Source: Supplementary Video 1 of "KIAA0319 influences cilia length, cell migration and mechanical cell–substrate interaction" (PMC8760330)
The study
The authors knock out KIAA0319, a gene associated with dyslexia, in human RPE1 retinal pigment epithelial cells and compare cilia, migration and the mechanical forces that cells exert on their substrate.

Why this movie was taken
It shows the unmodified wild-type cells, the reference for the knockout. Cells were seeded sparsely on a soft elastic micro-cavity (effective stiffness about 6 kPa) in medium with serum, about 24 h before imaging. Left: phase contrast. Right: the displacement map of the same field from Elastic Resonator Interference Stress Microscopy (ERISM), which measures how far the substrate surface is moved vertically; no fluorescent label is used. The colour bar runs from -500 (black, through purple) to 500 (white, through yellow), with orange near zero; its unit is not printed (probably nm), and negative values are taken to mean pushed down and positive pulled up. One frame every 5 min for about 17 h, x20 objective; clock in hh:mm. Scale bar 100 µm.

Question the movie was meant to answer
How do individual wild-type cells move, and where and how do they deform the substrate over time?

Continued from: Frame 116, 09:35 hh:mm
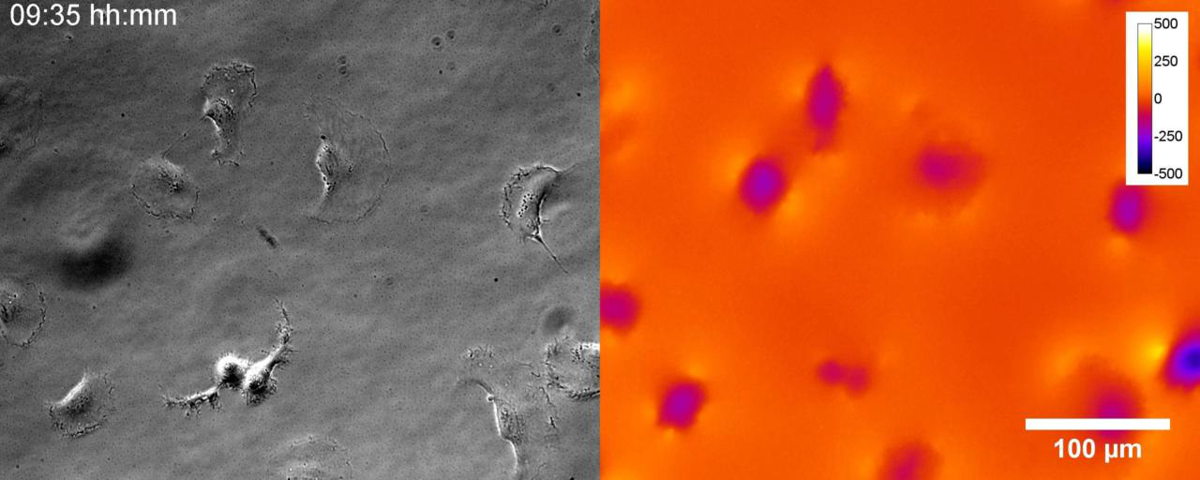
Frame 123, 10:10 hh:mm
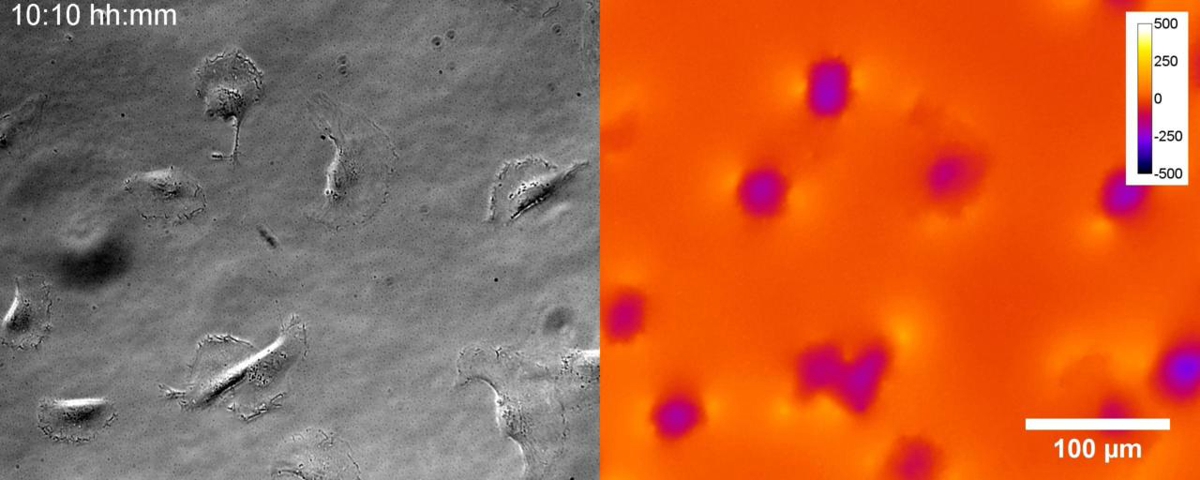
The new daughters rebuild a shared contractile structure and reach strong loading about 45 min after cleavage, on much the same schedule as the central cell's pair. They flatten against each other by 09:45–09:50, then open lamellae on opposite sides of a long, straight, phase-bright ridge. The ridge follows the line of the old tails, so retained attachments probably anchor its ends while protrusion goes out at right angles. Their dents broaden and deepen into a joined but still two-lobed trough, stronger on the right. Lift appears at the upper tail site by 09:45 and strengthens; this region carried no visible load just after division, so probably returning contractility and adhesion reinforcement made the difference.

The beaded thread between the earlier daughters parts on the upper side by about 09:45, some 2.5 h after cleavage, and the bead is drawn to the lower cell by 10:00. This looks like abscission with the midbody left to one daughter. Neither dent collapses. The upper daughter advances, draws its rear into a thin stalk, and its dent becomes compact under the body, with lift at both flanks.

The right-hand crescent loses its tail and turns its rear; its dent deepens, again release with redistribution. The ruffled right-border cell flattens and its dent eases to about 265 units. The lower-left cell's dent rounds up as it pivots.

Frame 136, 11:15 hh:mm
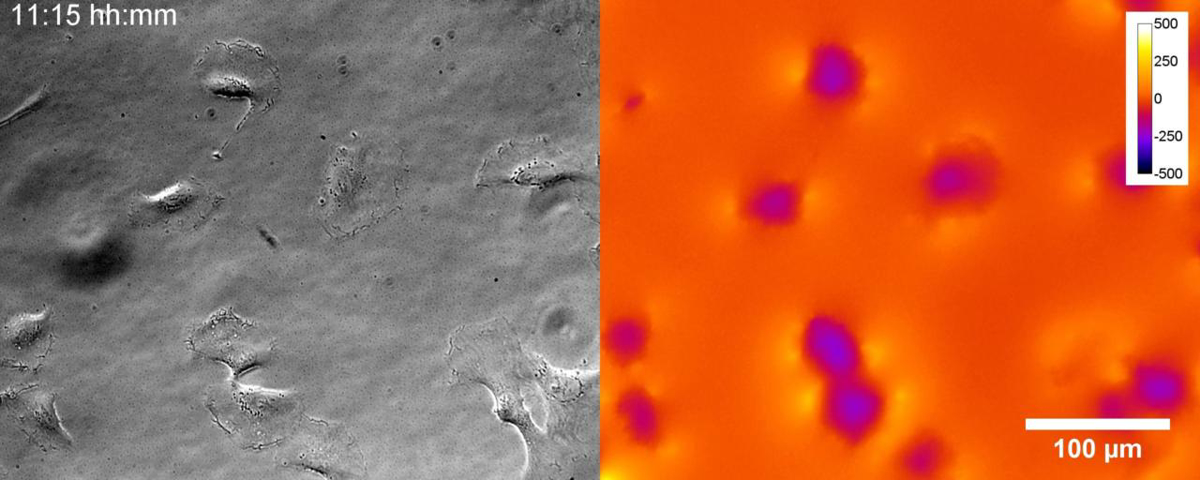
The new daughters dismantle the ridge they shared and turn into two polarised cells crawling apart. The ridge kinks by 10:30, its lower tail is lost by about 10:40 and its upper tail by 10:55, and the lift at the upper site fades with it, supporting the idea that those old attachments anchored the ridge. The joined trough re-forms roughly along the direction of separation as two deeper dents about 40 µm apart, nearly the spacing the central cell's pair had at a similar time after cleavage. Lift now lies beside each dent, so each daughter has probably built side adhesions and contractile bundles of its own. Their rears still meet at a narrow, bright waist, which could be a cytokinetic bridge or simple adhesion.

The cell right of the earlier daughters flattens its bright rear and loses the upper tip by 11:15, while its long-shallow dent broadens and deepens: a sharp crescent is not needed for loading. The lower-left cell contracts at 10:30, then repolarises about 25 µm away with a shallower dent.

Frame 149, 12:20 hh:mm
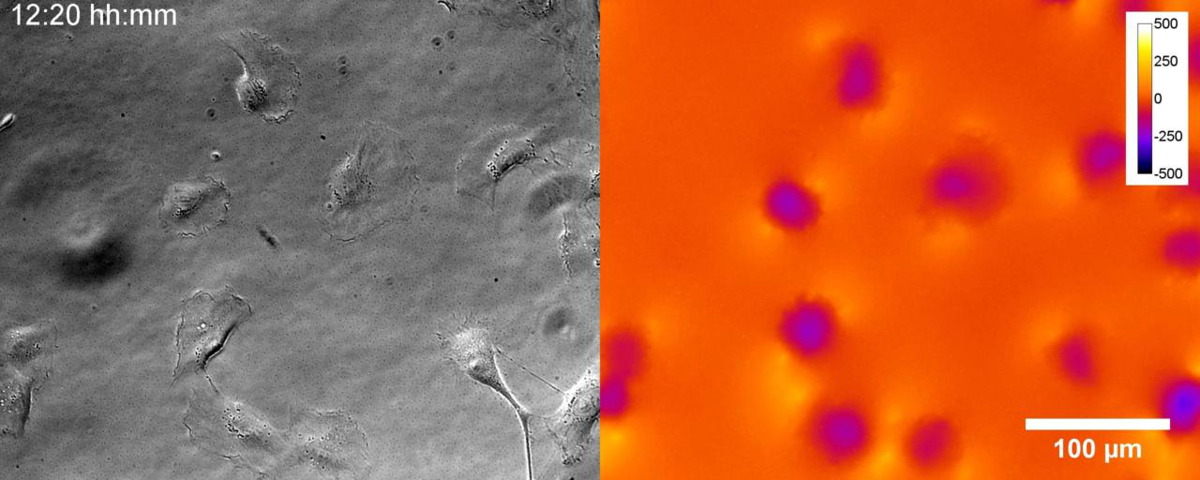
The second pair of daughters moves apart while each keeps its own strong load. Their dents separate from about 40 to 75 µm, and the waist between them stretches into a fine thread, nearly 3 h after cleavage. This favours a cytokinetic bridge, though a retraction fibre remains possible. The upper dent deepens by 11:50, then becomes irregular and shallower as the cell respreads, while lift persists beside the gap. The lower daughter forms a long ridge toward its right-hand neighbour, then flattens it by 12:20; their dents stay separate, so this contact does not visibly pool their loads.

The upper earlier daughter loses its tail by 11:35 and turns. Its dent weakens and elongates toward a new tail, with lift at both ends, so the force axis again follows polarity. Its sister flattens its rear, yet its dent becomes rounder and deeper.

The broad lower-right cell gathers a diffuse dent into a distinct one by 12:00, then abruptly retracts its lamella between 12:10 and 12:20. The dent shrinks despite a long anchored tail, as before earlier mitoses, but simple retraction is equally possible.

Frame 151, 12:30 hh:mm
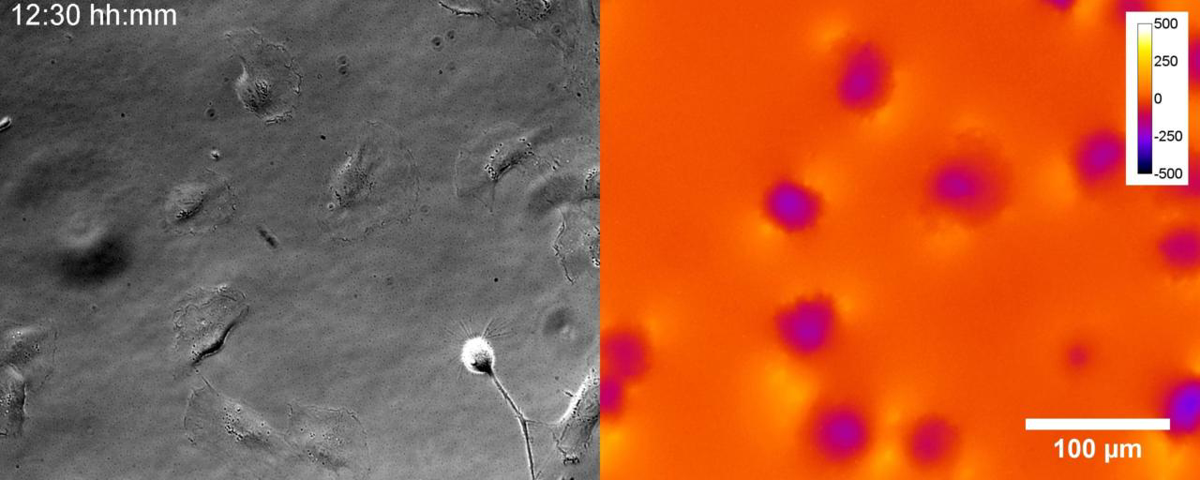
The lower-right cell is very probably entering mitosis, which now looks more likely than the simple retraction I left open at 12:20, although no cleavage is visible yet. In ten minutes its flattened front collapses into a pear-shaped body, then an almost spherical, phase-bright one about 20–25 µm across. The dent shrinks in step, already small at 12:25 while the body is still drawn out, and only a faint spot by 12:30. As in the earlier two cells, adhesions and stress fibres are probably coming apart while actomyosin moves into a rounding cortex.

Fine straight retraction fibres mark where the old front stuck, and the long tail still holds, yet neither produces visible lift: anchorage persists with little pulling on it. The thread to the right-hand neighbour is lost between 12:25 and 12:30, but that neighbour's deep dent persists, so the link was not sustaining its load.

The remaining interphase cells keep their dents with only minor changes.

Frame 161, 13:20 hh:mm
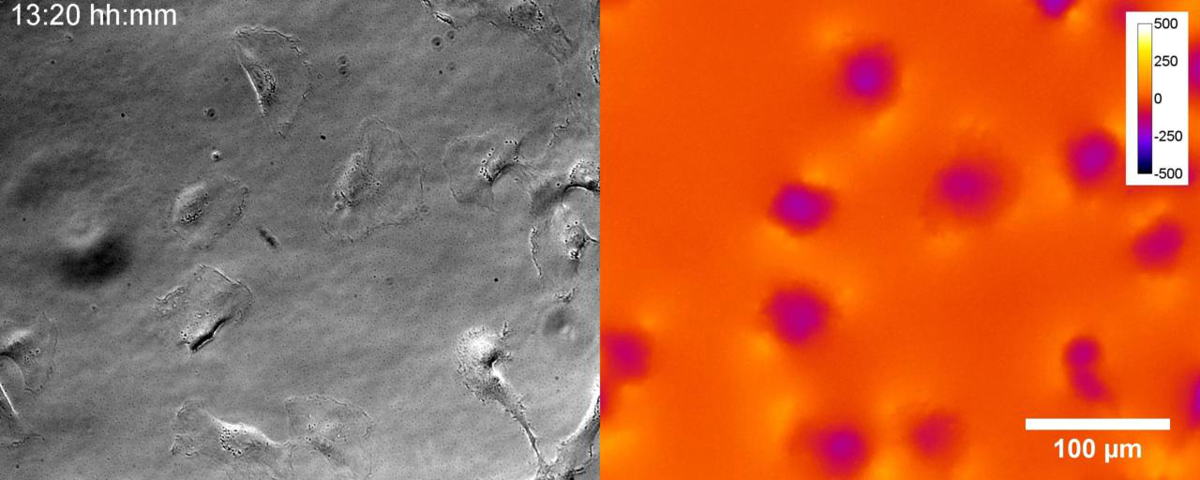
The lower-right cell was indeed in mitosis: it divides, and its daughters take up load on the same short schedule as the earlier pairs. It stays spherical through 12:45 as its faint dent nearly vanishes, and by 12:55 it has cleaved into two touching round daughters. They still hardly move the substrate, consistent with tension confined to the cortex and furrow. By 13:05 the lower daughter broadens into the old tail while only a trace of a dent is visible. By 13:10 both bodies roughen and a two-lobed dent appears; by 13:20 they have fanned out and it has deepened, with minima about 20 µm apart. Spreading slightly precedes pushing, probably as new adhesions engage reassembling basal actomyosin.

The tail leads to one daughter and lies about 30–40° from the division axis, so attachment is at most a loose guide to orientation here.

The uppermost cell straightens its rear into a taut edge by 13:20, and its dent rounds up. The second pair's connecting thread is no longer visible, yet both daughters stay loaded.

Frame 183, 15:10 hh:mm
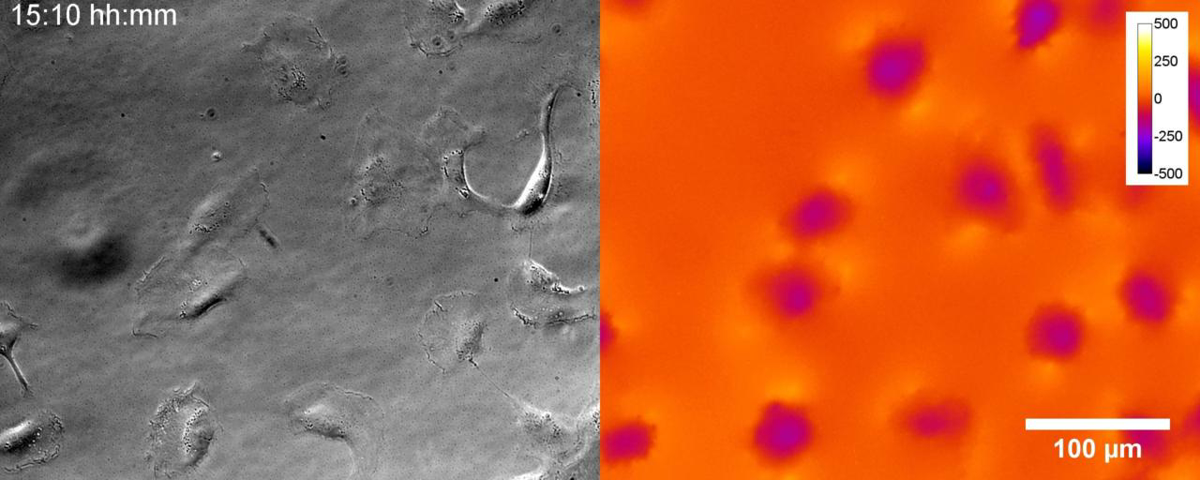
The third pair of daughters separates unequally, unlike the second pair. By 13:40 the upper daughter's dent has deepened, with strong lift on both sides, so it is probably gripping through new side adhesions within about 45 min of cleavage. The lower daughter moves along the old tail instead. Its lobe fades to a streak by 14:15, and by 14:35 only a thin thread joins the bodies; at 15:10 it is barely visible but still spans most of the gap. The upper dent stays compact as its cell spreads; the scale bar obscures much of the lower one's load.

Near the right border, a cell linked by a strand to the crescent on its left collapses between 15:00 and 15:10 into a bright, curved body. The visible part of its dent nearly vanishes, leaving mitotic entry or simple retraction open. The crescent's dent meanwhile lengthens along its taut rear and becomes shallower.

The two left-hand cells spread into contact, their dents closing from about 80 to 60 µm without merging. The lower-middle crescent again pushes only weakly despite its polarised shape.

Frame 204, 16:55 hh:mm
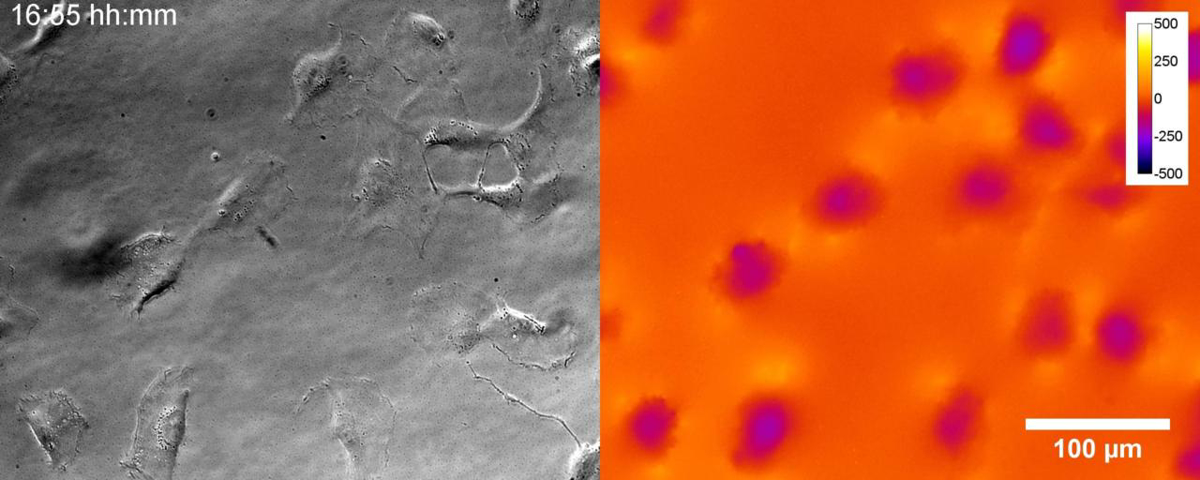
The collapsed cell near the right border was entering mitosis, which settles the question left at 15:10. It is a sphere by 15:30, with almost no dent, and has cleaved by 15:35. By 15:50 the daughters begin to spread and a small dent appears, and by 16:00 it is clearly two-lobed, so loading again returns about 15 min after cleavage, probably as adhesions and basal actomyosin reassemble. This load does not last: after 16:25 the visible part weakens into shallow, separate streaks, while thin strands link the daughters and their crescent neighbour.

Another cell at the right border repeats the cycle. It loses its dent while rounding by 16:10–16:20, cleaves by 16:25, and its daughters spread and push again from about 16:40.

The crescent's dent gathers and deepens between 15:30 and 16:00 as its rear turns through roughly a right angle, showing that load again follows reorientation. The two left-hand cells crawl apart, their dents separating from about 60 to 80 µm, so contact did not hold them together.

At the lower right, the lower third daughter withdraws its lamella by 16:20, and the fine thread left between the sisters thickens into a process 80–100 µm long. It carries no visible dent, but a dent of about 150 units stays under the retracted body, which argues for retraction rather than mitotic entry.

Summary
RPE1 cells crawl by extending an actin-driven lamella, anchoring its sides through adhesions and contracting between them. Contraction passed through peripheral adhesions probably compresses the substrate under the body and lifts it at the flanks. At 00:00 every spread cell carried a dent of roughly 130–200 units. Dents followed the bodies, and they elongated or turned when cells changed polarity (02:45, 03:55, 05:25). Rear release often redistributed load and enlarged or deepened the dent instead of relaxing the cell (00:55, 02:40–03:00, 06:35).

Division was the main interruption. Six cells lost nearly all their visible load as they rounded, cleaving by about 06:00 (very probably, at the left border), 07:10, 09:25, 12:55, 15:35 and 16:25 (right border); another rounded at 08:05 and left view. Daughters began pushing again within about 10–20 min. The three pairs followed fully regained strong loading within about 45 min, in at least one daughter; the 15:35 pair's load weakened after 16:25. By 16:55 more cells occupied the field, through division and cells entering from outside, and most still had separate dents.

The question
The movie answers it partly. It clearly shows where vertical deformation occurs: a dent under the body with weaker lift beside it, mostly at the lateral ends of the taut rear rather than under the leading edge (00:00, 05:25). It also shows that movement is stepwise, with protrusion, load transfer and rear release (02:45–03:55), and that cells turn often. Load requires anchored interphase attachment but does not simply follow polarity: some sharp crescents pushed weakly (03:55, 15:10), while a compact, ruffled, unpolarised cell at the right border made the deepest dent, about 480 units (08:55). Horizontal traction is not measured, adhesions and myosin are unlabelled, and few cells were followed throughout, so speed, persistence and mechanism remain open. Comparison with the knockout needs its own movie.

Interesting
First, unloading begins before full mitotic rounding (08:40–09:10, 12:10–12:30), and respreading precedes or accompanies reloading (07:20–07:25, 09:35). In other cells, CDK1–cyclin B1 triggers kindlin loss and focal-adhesion disassembly at mitotic entry (PMC9106588), which probably sets the timing. I am confident of the sequence, less so of the cause. Imaging paxillin, myosin and a Cdk1 reporter with ERISM, with Cdk1 inhibition, would test it.

Second, dents often deepen after rear release. The remaining adhesions may take up tension, or a thicker, more compact body may press harder. The pattern recurred, but the explanation is uncertain. Laser-cutting a rear bundle while measuring cell height, vertical displacement and in-plane traction could separate these.

Third, touching or tethered cells usually keep separate dents (01:45, 12:20), and losing a thread did not abolish a neighbour's load (04:10–04:25, 12:30); even sisters joined by a beaded, bridge-like thread kept theirs when it parted near 09:45. Sparse RPE1 cells may transmit little tension through such links. I am moderately sure, because vertical maps could miss lateral coupling. In-plane traction maps before and after cutting a link, with cadherin labelled, would test this.

